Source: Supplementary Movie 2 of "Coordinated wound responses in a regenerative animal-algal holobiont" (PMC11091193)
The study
The authors cut the marine acoel worm Convolutriloba longifissura, which carries Tetraselmis green algae between its own cells, and follow how both the animal and its algae respond while the missing body parts are rebuilt.

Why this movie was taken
It is part of the basic description of head regeneration from tail fragments. It shows the newly regenerated head of one living worm at 3 days after amputation; a companion movie shows an anterior blastema at 2 days. The worm was anaesthetised with magnesium chloride and filmed on an inverted epifluorescence microscope. Grey is bright field; green is a display colour for chlorophyll autofluorescence, which marks the algal cells. No added label or gene knockdown is described for this movie. Single panel; the anterior end appears to be at the top. Images every 4 s for 5 min; the printed clock is minutes:seconds. Scale bar 50 µm.

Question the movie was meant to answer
How do the algal cells behave near the boundary between older and newly formed tissue at this stage, and where are they found?

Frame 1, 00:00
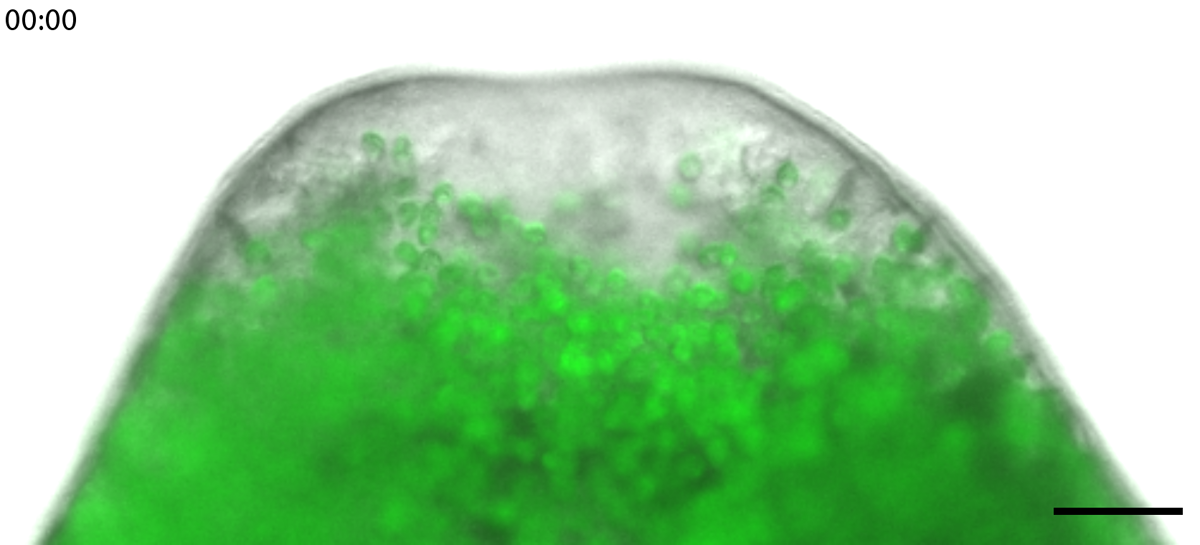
The worm has rebuilt a head tip of its own cells, and its algal partners have only partly filled it. In acoels generally, the body is a nearly solid mass of cells without a permanent gut cavity, and new tissue comes from dividing stem cells called neoblasts. Those cells carry no algae, so *Tetraselmis*, which lives between animal cells in this host, has to reach new tissue from the old. The movie asks how it behaves at that boundary, with chlorophyll autofluorescence marking each alga.

At 3 days the epidermis is continuous around a smooth, blunt head. Chlorophyll is dense in the tissue behind, where overlapping layers blur into haze, and thins over a ragged front into single algae. Each is roughly 8–10 µm across, and several look like rings or cups, as expected from the cup-shaped chloroplast of *Tetraselmis*. The algae extend farther forward on both flanks than at the midline, where about 60–70 µm of tissue behind the tip is nearly free of them. The regenerating brain and statocyst may occupy that space, though neither can be identified here. Scattered algae ahead of the front suggest that colonisation has begun, but one frame cannot show whether they move by themselves or are carried by host tissue.

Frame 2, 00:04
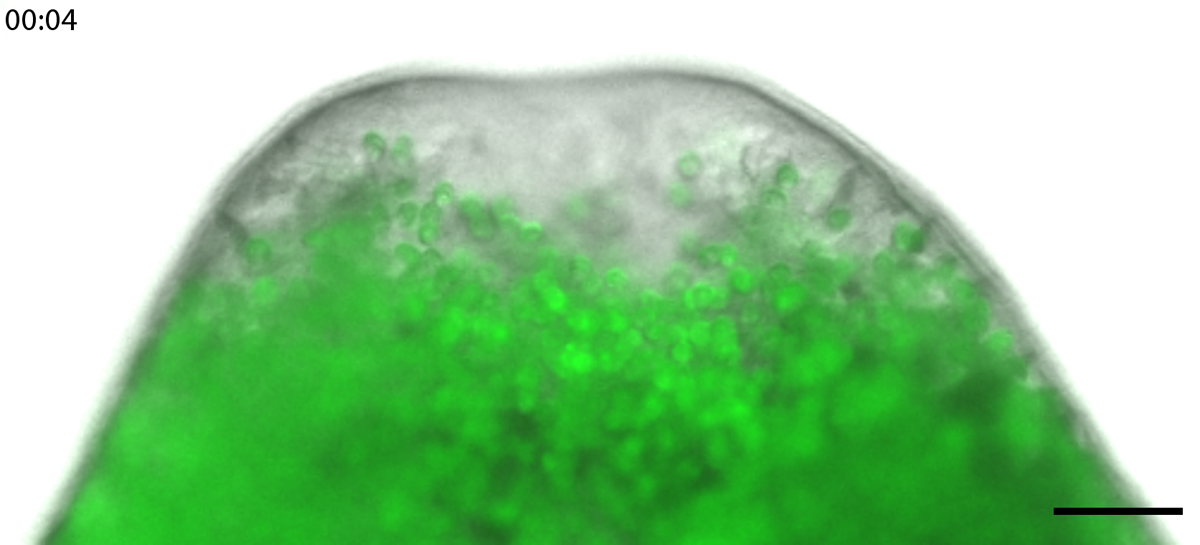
The algae at the boundary stay almost where they were for these 4 s, so they are not swimming freely through the new tissue. Most cells along the front, including the two lone algae ahead of it beside the midline, keep their places and neighbours to within about 1 µm. Free-living *Tetraselmis* swims with flagella fast enough to cross this whole field in seconds. In the related acoel *Symsagittifera*, the algae lose their flagella inside the host, and the same probably holds here, with surrounding animal cells also hemming them in.

One possible exception is a faint, out-of-focus alga in the sparse midline tissue, which lies about 4 µm farther back and to one side, while the shadowed tissue next to it also changes shape. A local host movement or a slight focal shift could explain this, and a single step does not establish active migration. The head outline stays steady, consistent with anaesthesia.

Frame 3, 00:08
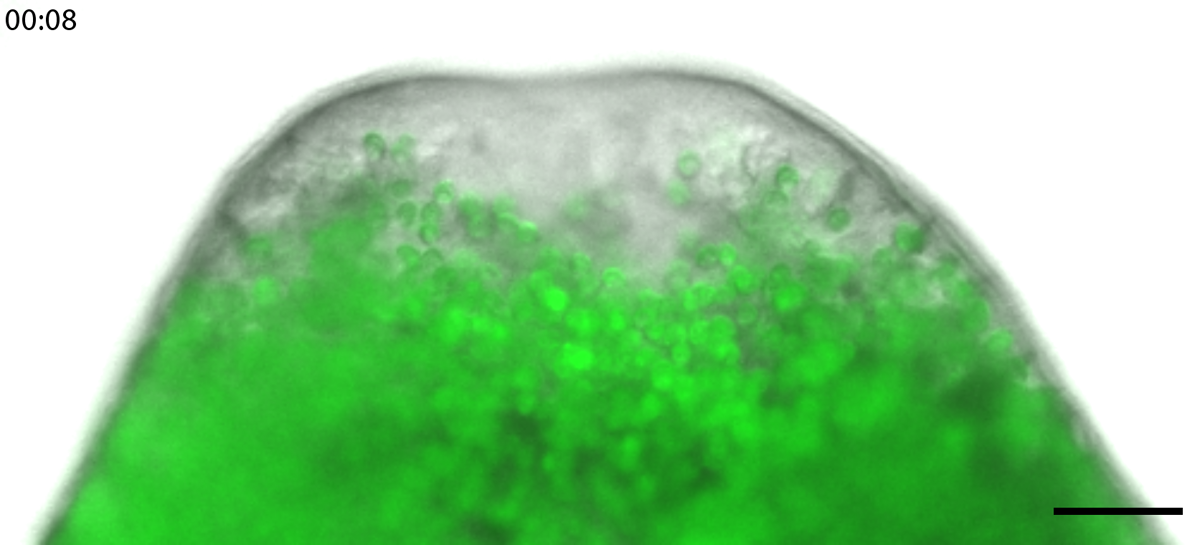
The algae still hold the same ragged boundary. Over another 4 s none of them clearly advances into the alga-poor midline tissue, and most keep their neighbours to within about 1 µm. The faint midline alga flagged earlier moves at most about 2 µm, so it shows no sustained migration, and a small host movement or focal change becomes the likelier explanation for its earlier step.

What does change is partly shared. The chlorophyll signal has risen by about a tenth since 00:00 in dense tissue across the whole field, with no matching movement. That could be the algae's fluorescence yield climbing as their photosystems meet the excitation light, as happens when dark-adapted chlorophyll is illuminated (PMC7076723), or a change in lamp or camera; it is not new chlorophyll or new algae. It may contribute to the fuller, more uniform look of one bright alga just behind the midline front. A small cluster nearby shows its rims differently, so a few cells there have probably also tilted or shifted in depth. On one flank, an alga near the epidermis loses its sharp outline while the dark tissue beside it pales, which fits small movements of the host's body wall. Anaesthesia may not stop all of these.

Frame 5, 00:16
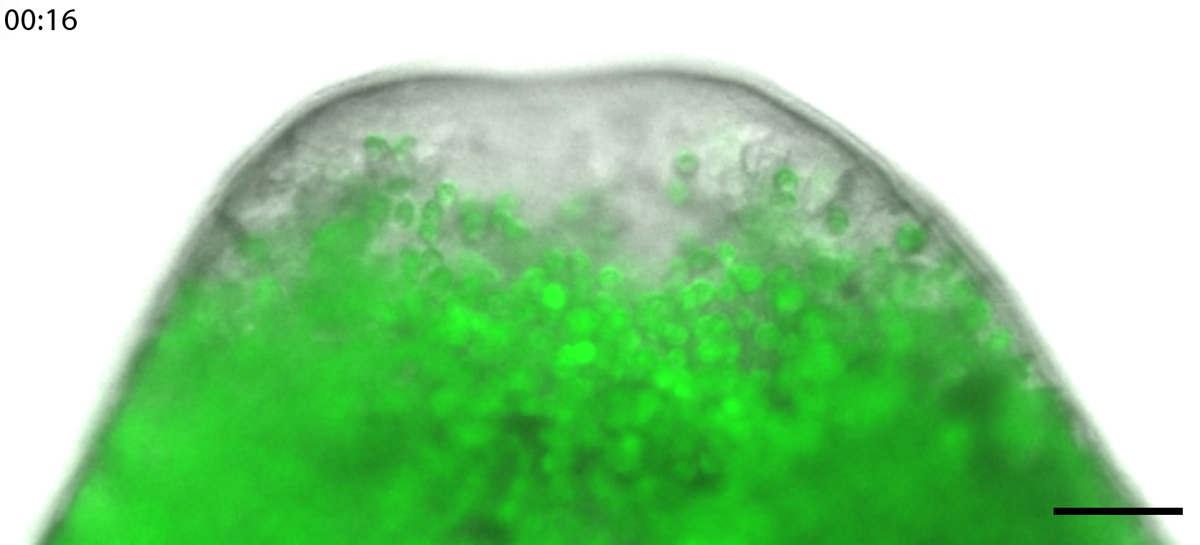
The algae shift locally within the boundary tissue, but the front as a whole does not advance. Just behind the midline, one of the brightest algae moves about 2–3 µm forward and sideways over 8 s, while another bright alga a short distance ahead stays within about 1 µm. That difference rules out drift of the whole worm and fits local deformation of the host tissue, probably by residual contraction of muscle or parenchymal cells, although the alga's own movement cannot be excluded.

Beside this cluster, a ring-shaped alga becomes visible by 00:16 in a gap that looked nearly free of algae. It most likely came up from a deeper layer, since no alga is seen crossing the gap. On the flank, an alga beside the epidermis now has a crisp, round outline, which supports the earlier reading of depth shifts. The foremost pair on the other flank changes from rings to more open cups, probably by tilting. The midline tip remains poor in algae.

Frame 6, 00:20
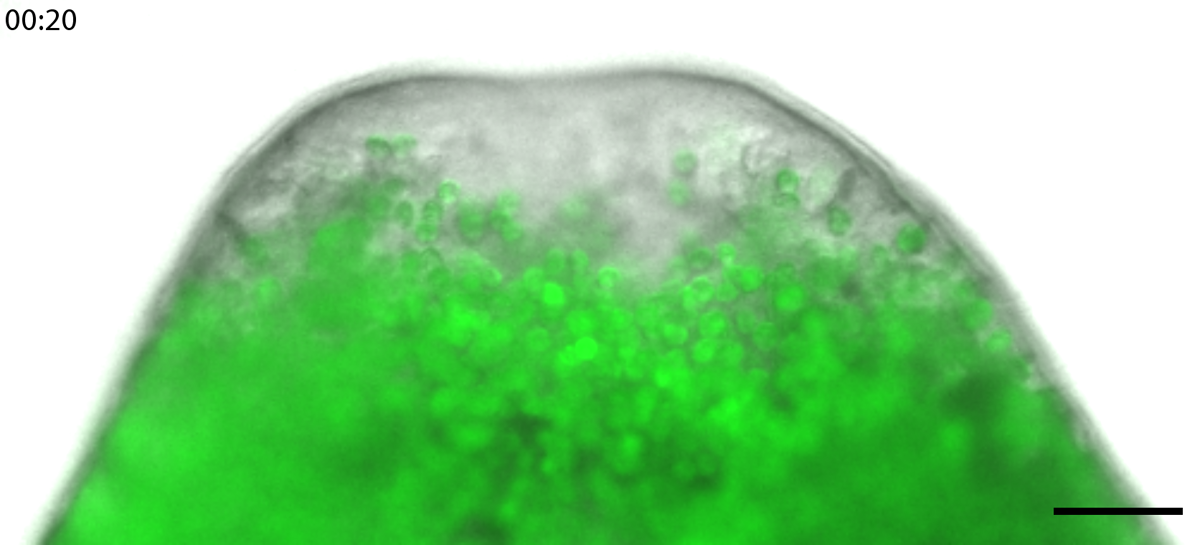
The host tissue keeps shifting in small, uneven ways, and the algae behind the boundary shift with it while the front stays in place. The bright midline alga noted earlier moves about 2 µm farther forward, but a dimmer cell touching it does not follow, so the two begin to separate. The bright alga ahead moves forward by only about 1 µm. On the other side of the cluster, an alga shifts about 2 µm sideways and stands out more clearly from the ring-shaped cell in front of it. Neighbours moving in different directions fit local host contraction. Continued forward movement by one cell keeps active crawling possible, though 12 s is too short to tell.

Some algae also change depth or tilt. A ring-shaped alga emerges beside the bright one, while another at the cluster's outer edge blurs. The foremost flank pair changes from open cups to fuller ovals, a reversible change that supports tilting or refocusing. The midline tip remains poor in algae.

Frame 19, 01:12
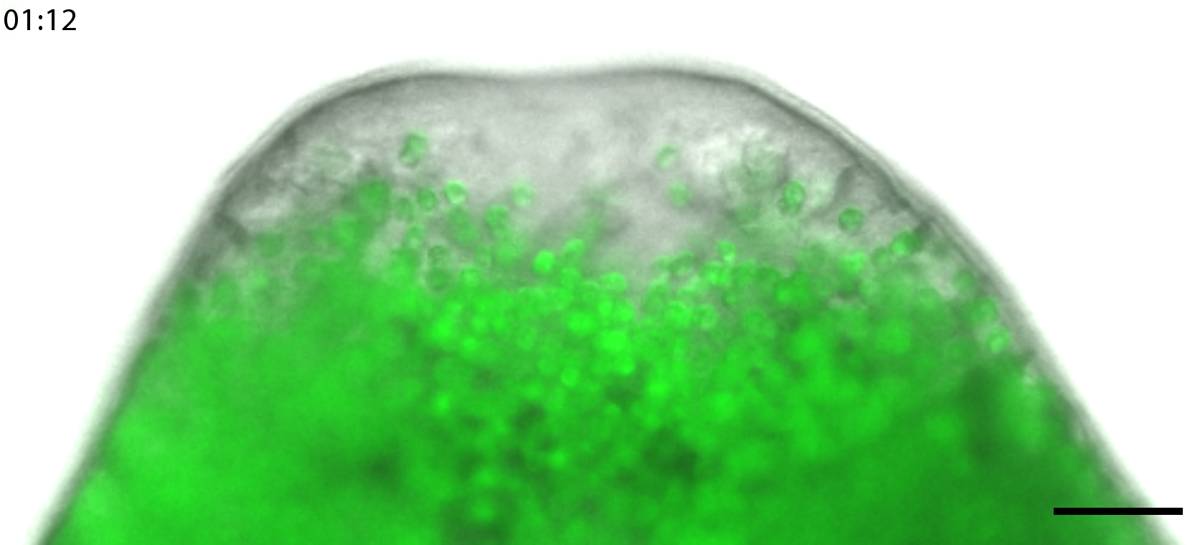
Some algae at the midline are now gaining ground, although the symbiont layer makes no wholesale advance into the new head. After 52 s the front keeps its notch and the tip is still poor in algae. Just behind the notch, however, one bright alga can be followed from 00:36 and moves steadily forward by about 8 µm by 01:12, roughly 0.2 µm/s, leaving behind a bright neighbour it had touched. A dimmer alga on the same side advances about 4–5 µm. These movements are far below swimming speed but persistent, so crawling, or a local stream of host tissue carrying the algae, becomes more plausible than random jostling for these cells.

Elsewhere the directions are mixed. Beside the midline, the more anterior of two isolated algae has drifted gradually about 7 µm inward, while the one just behind it stays within about 1 µm. On the opposite flank, the foremost pair has moved inward and now looks like one body, because the two overlap. Algae nearer the epidermis instead shift 4–6 µm backward or outward, while the head outline hardly changes.

Parenchymal cells squeezing or carrying algae would explain such unequal local movement; active algal movement remains possible. Behind the front, dark gaps change shape and different algae stand out, probably as layers shift and algae tilt.

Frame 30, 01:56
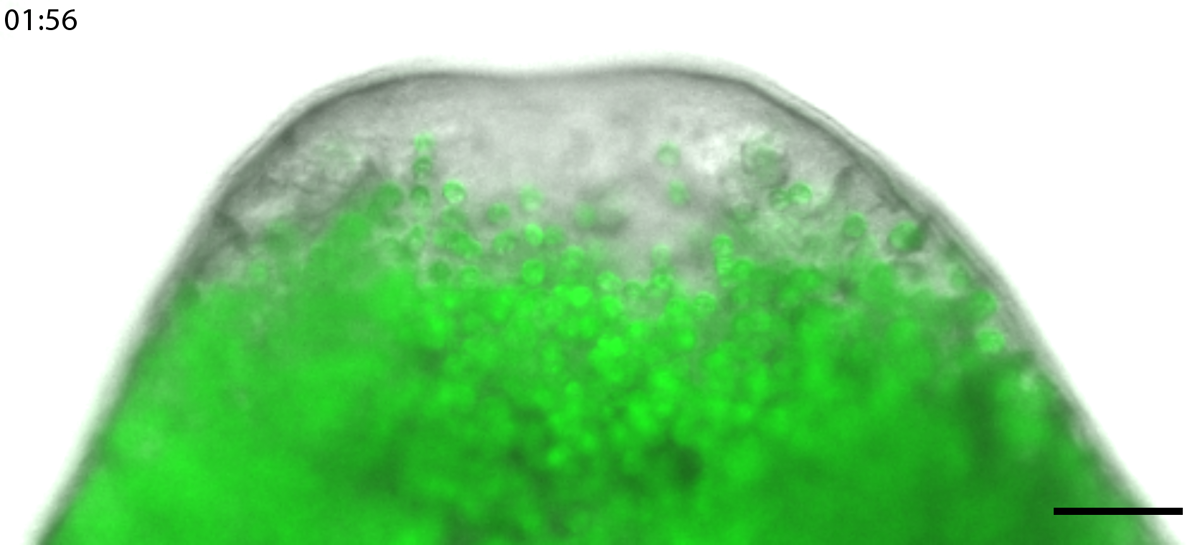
A few midline algae keep moving forward while their neighbours go elsewhere, so the front is being reshaped locally. The bright alga that was already advancing gains about another 10 µm, making roughly 18–19 µm forward since 00:36, before it slows near 01:56. A dimmer neighbour moves forward about 4 µm and slides 7 µm sideways, and a third alga behind them gains about 8 µm. Their shared direction suggests that host parenchyma is carrying or squeezing the group, but their unequal distances also allow individual crawling. Beside them another alga moves inward and back by about 6 µm, so this is no even tide of tissue.

Over the same 44 s the two isolated algae beside the midline stay within about 1 µm, so the anterior one's earlier inward drift has stopped. On the opposite flank, the foremost pair again appears as two cells, one about 10 µm behind the other, confirming that they had overlapped. Just behind the midline, a bright alga slid sideways about 5 µm in the last 20 s while the ring-shaped cell beside it moved much less, so neighbours can slip past each other. More single algae are now distinct on one side of the midline. The tip remains poor in algae.

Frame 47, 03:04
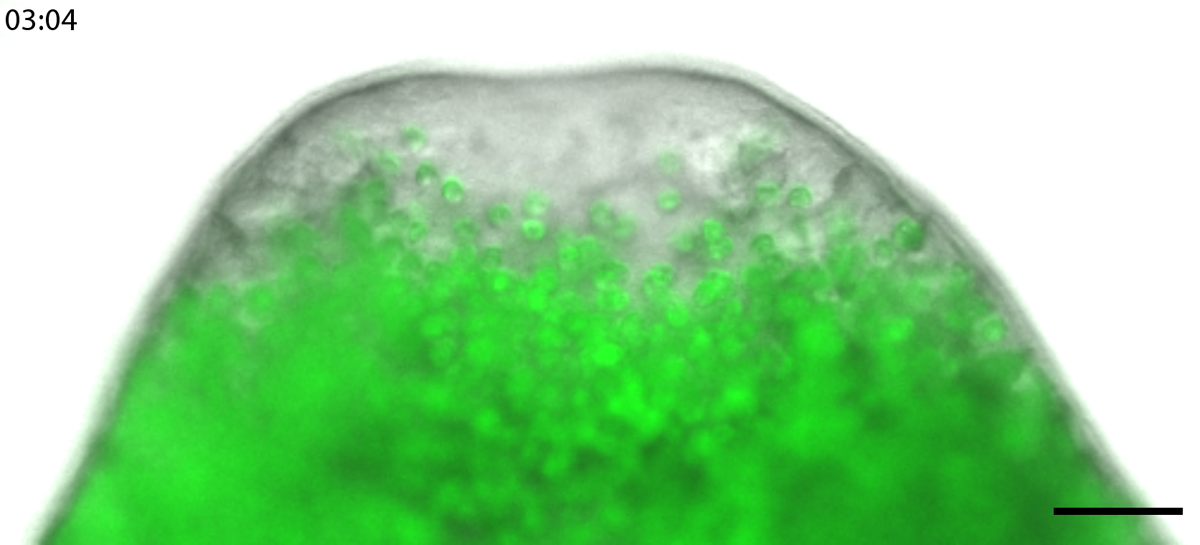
Algae now show in the midline notch, which was almost clear at 01:56, though much of this change looks like movement in depth. A faint, blurred alga already there shifts about 6–7 µm across the notch and sharpens, and a second soft ring appears beside it. The part of the notch with strong chlorophyll signal nearly doubles, while the part with any signal grows by only about a seventh, as expected if host tissue brings algae toward the focal plane more than new ones enter from behind. The bright alga that advanced earlier holds its place, and the foremost tip stays poor in algae.

Other movements partly cancel out. Over 68 s the two isolated algae beside the midline ended up roughly 3–5 µm farther back, and the anterior one is fainter, probably because it sank out of focus. On the opposite flank, the foremost pair spread from about 10 to 15 µm apart, the leader shifting forward and outward while its follower shifted back. An alga bordering the notch lies about 7 µm farther forward.

Algae therefore gain and lose ground within the same minute, as expected if host muscle or parenchymal cells push them around; independent crawling is not excluded. Within the last 20 s, two neighbours on one edge of the notch closed up from about 10 µm apart until they overlapped, showing that spacing can change without division.

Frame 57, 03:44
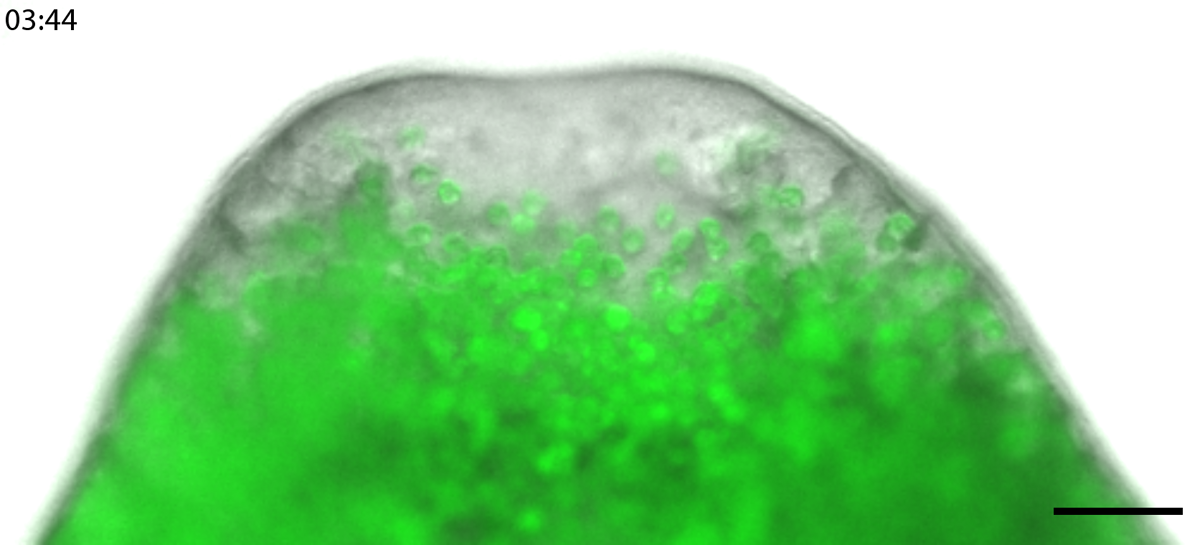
The host tissue shifts unevenly around the midline algae, and some lose ground toward the older tissue. Over 40 s, the rear of the two isolated algae beside the midline ended up about 6 µm farther back, mostly in the first half, while the one ahead stayed within about 2 µm. A faint dark strand of host tissue is now clearer between them, perhaps a fold or muscle fibre.

The two soft algae in the notch sharpen into clear rings, so they have come fully into focus, and the rear one slides about 6 µm backward and sideways, leaving them about 12 µm apart. Deeper in the notch, two cells that had overlapped separate to about 10 µm, one of them moving 4–5 µm forward and sideways. The neighbours on the notch edge that closed up by 03:04 stay overlapped, so contacts can last or break independently of each other. Just behind, a bright alga slid back about 4 µm in the last 20 s while a cluster beside it hardly moved. Such uneven motion, in both directions, fits host contraction and relaxation better than migration of the whole front, although slow crawling by single cells remains possible.

On one flank, the leader of the foremost pair fades, probably sinking out of focus, while its follower stays in place and flattens in outline, probably by tilting. Near the opposite epidermis, an alga shifted about 4 µm forward. The tip remains poor in algae.

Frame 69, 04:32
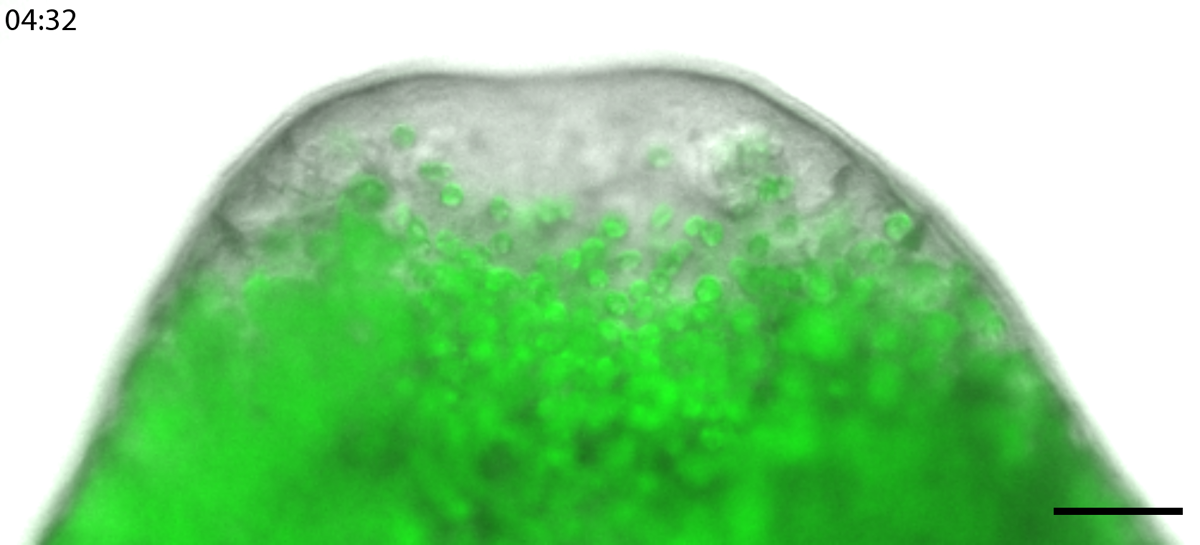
The algae that now stand in the notch stay there, and two of them close up as the host tissue keeps reshuffling the layer. The rear of the two clear rings moves about 6–7 µm forward and inward by 04:12, then slips over or under its neighbour, so that by 04:32 they look like one bright cell. No division or loss is needed to explain this change in number. The front as a whole gains little over these 48 s.

On the flank with the foremost algae, the leader moves about 4 µm outward and comes into focus, while the next alga shifts about 4–5 µm inward. On the other flank, a bright alga moves about 6–7 µm toward the midline, mostly by 04:12, then nearly stops. The rear isolated alga holds its place within about 2 µm. These stop-and-go shifts fit brief muscle or parenchymal cell movements, though crawling is not excluded.

Behind them, the two brightest algae can no longer be followed, probably after depth shifts. A rounded body about 14 µm across emerges on one flank; it may be overlapping algae or a host cell. The tip remains poor in algae.

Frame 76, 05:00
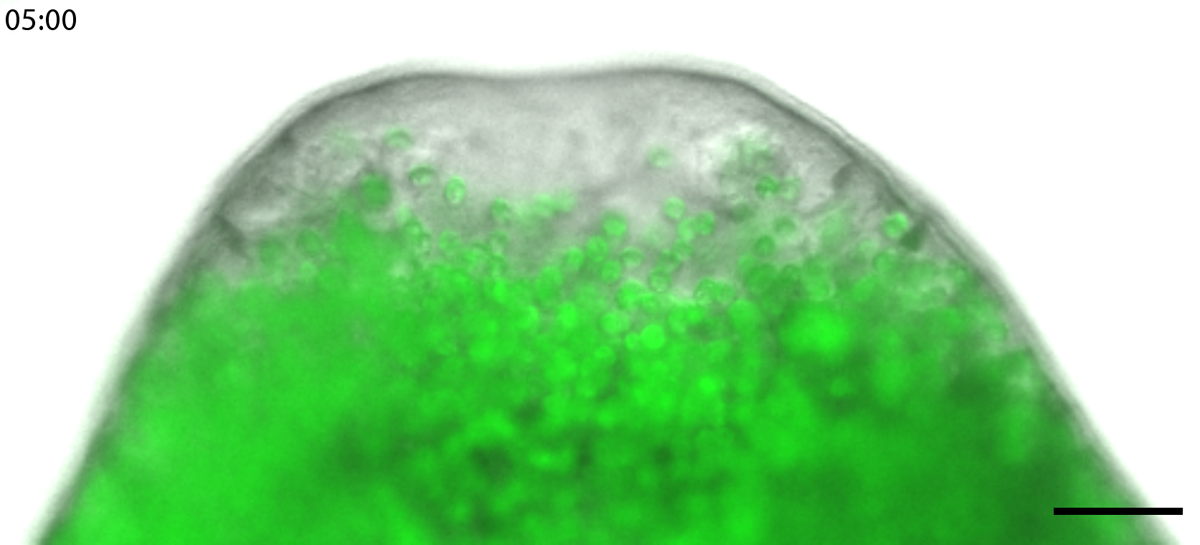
The algae are still being shifted locally at the end of the recording, but the boundary is no longer quite where it began: single algae now occupy the midline notch that was nearly clear in the first frames. Since 00:20, when the overall chlorophyll signal had nearly levelled off, the part of the notch showing any chlorophyll has grown by about half. Some algae came forward in the plane and others came into focus, so this is a local gain in view and not proof of net colonisation.

Beside the notch, the rear isolated alga moves about 6 µm sideways and forward, regaining much of the ground it had lost, while a neighbouring pair drifts 2–3 µm the opposite way, narrowing the gap from about 13 to 10 µm. Opposing motion within one small patch fits squeezing by host muscle or parenchymal cells, though crawling is not excluded. On the notch edge, a body that had looked like one cell now shows two rings, probably the overlapped neighbours parting again.

On one flank, the second of the foremost algae moves back outward by about 5 µm, mostly after 04:48, largely undoing its inward shift. Behind the notch, one bright alga fades into dim rings as another sharpens nearby, probably by depth shifts. The rounded flank body now carries more uniform chlorophyll signal, so algae are likelier than a host cell. The tip itself remains poor in algae, and what moves them stays open.

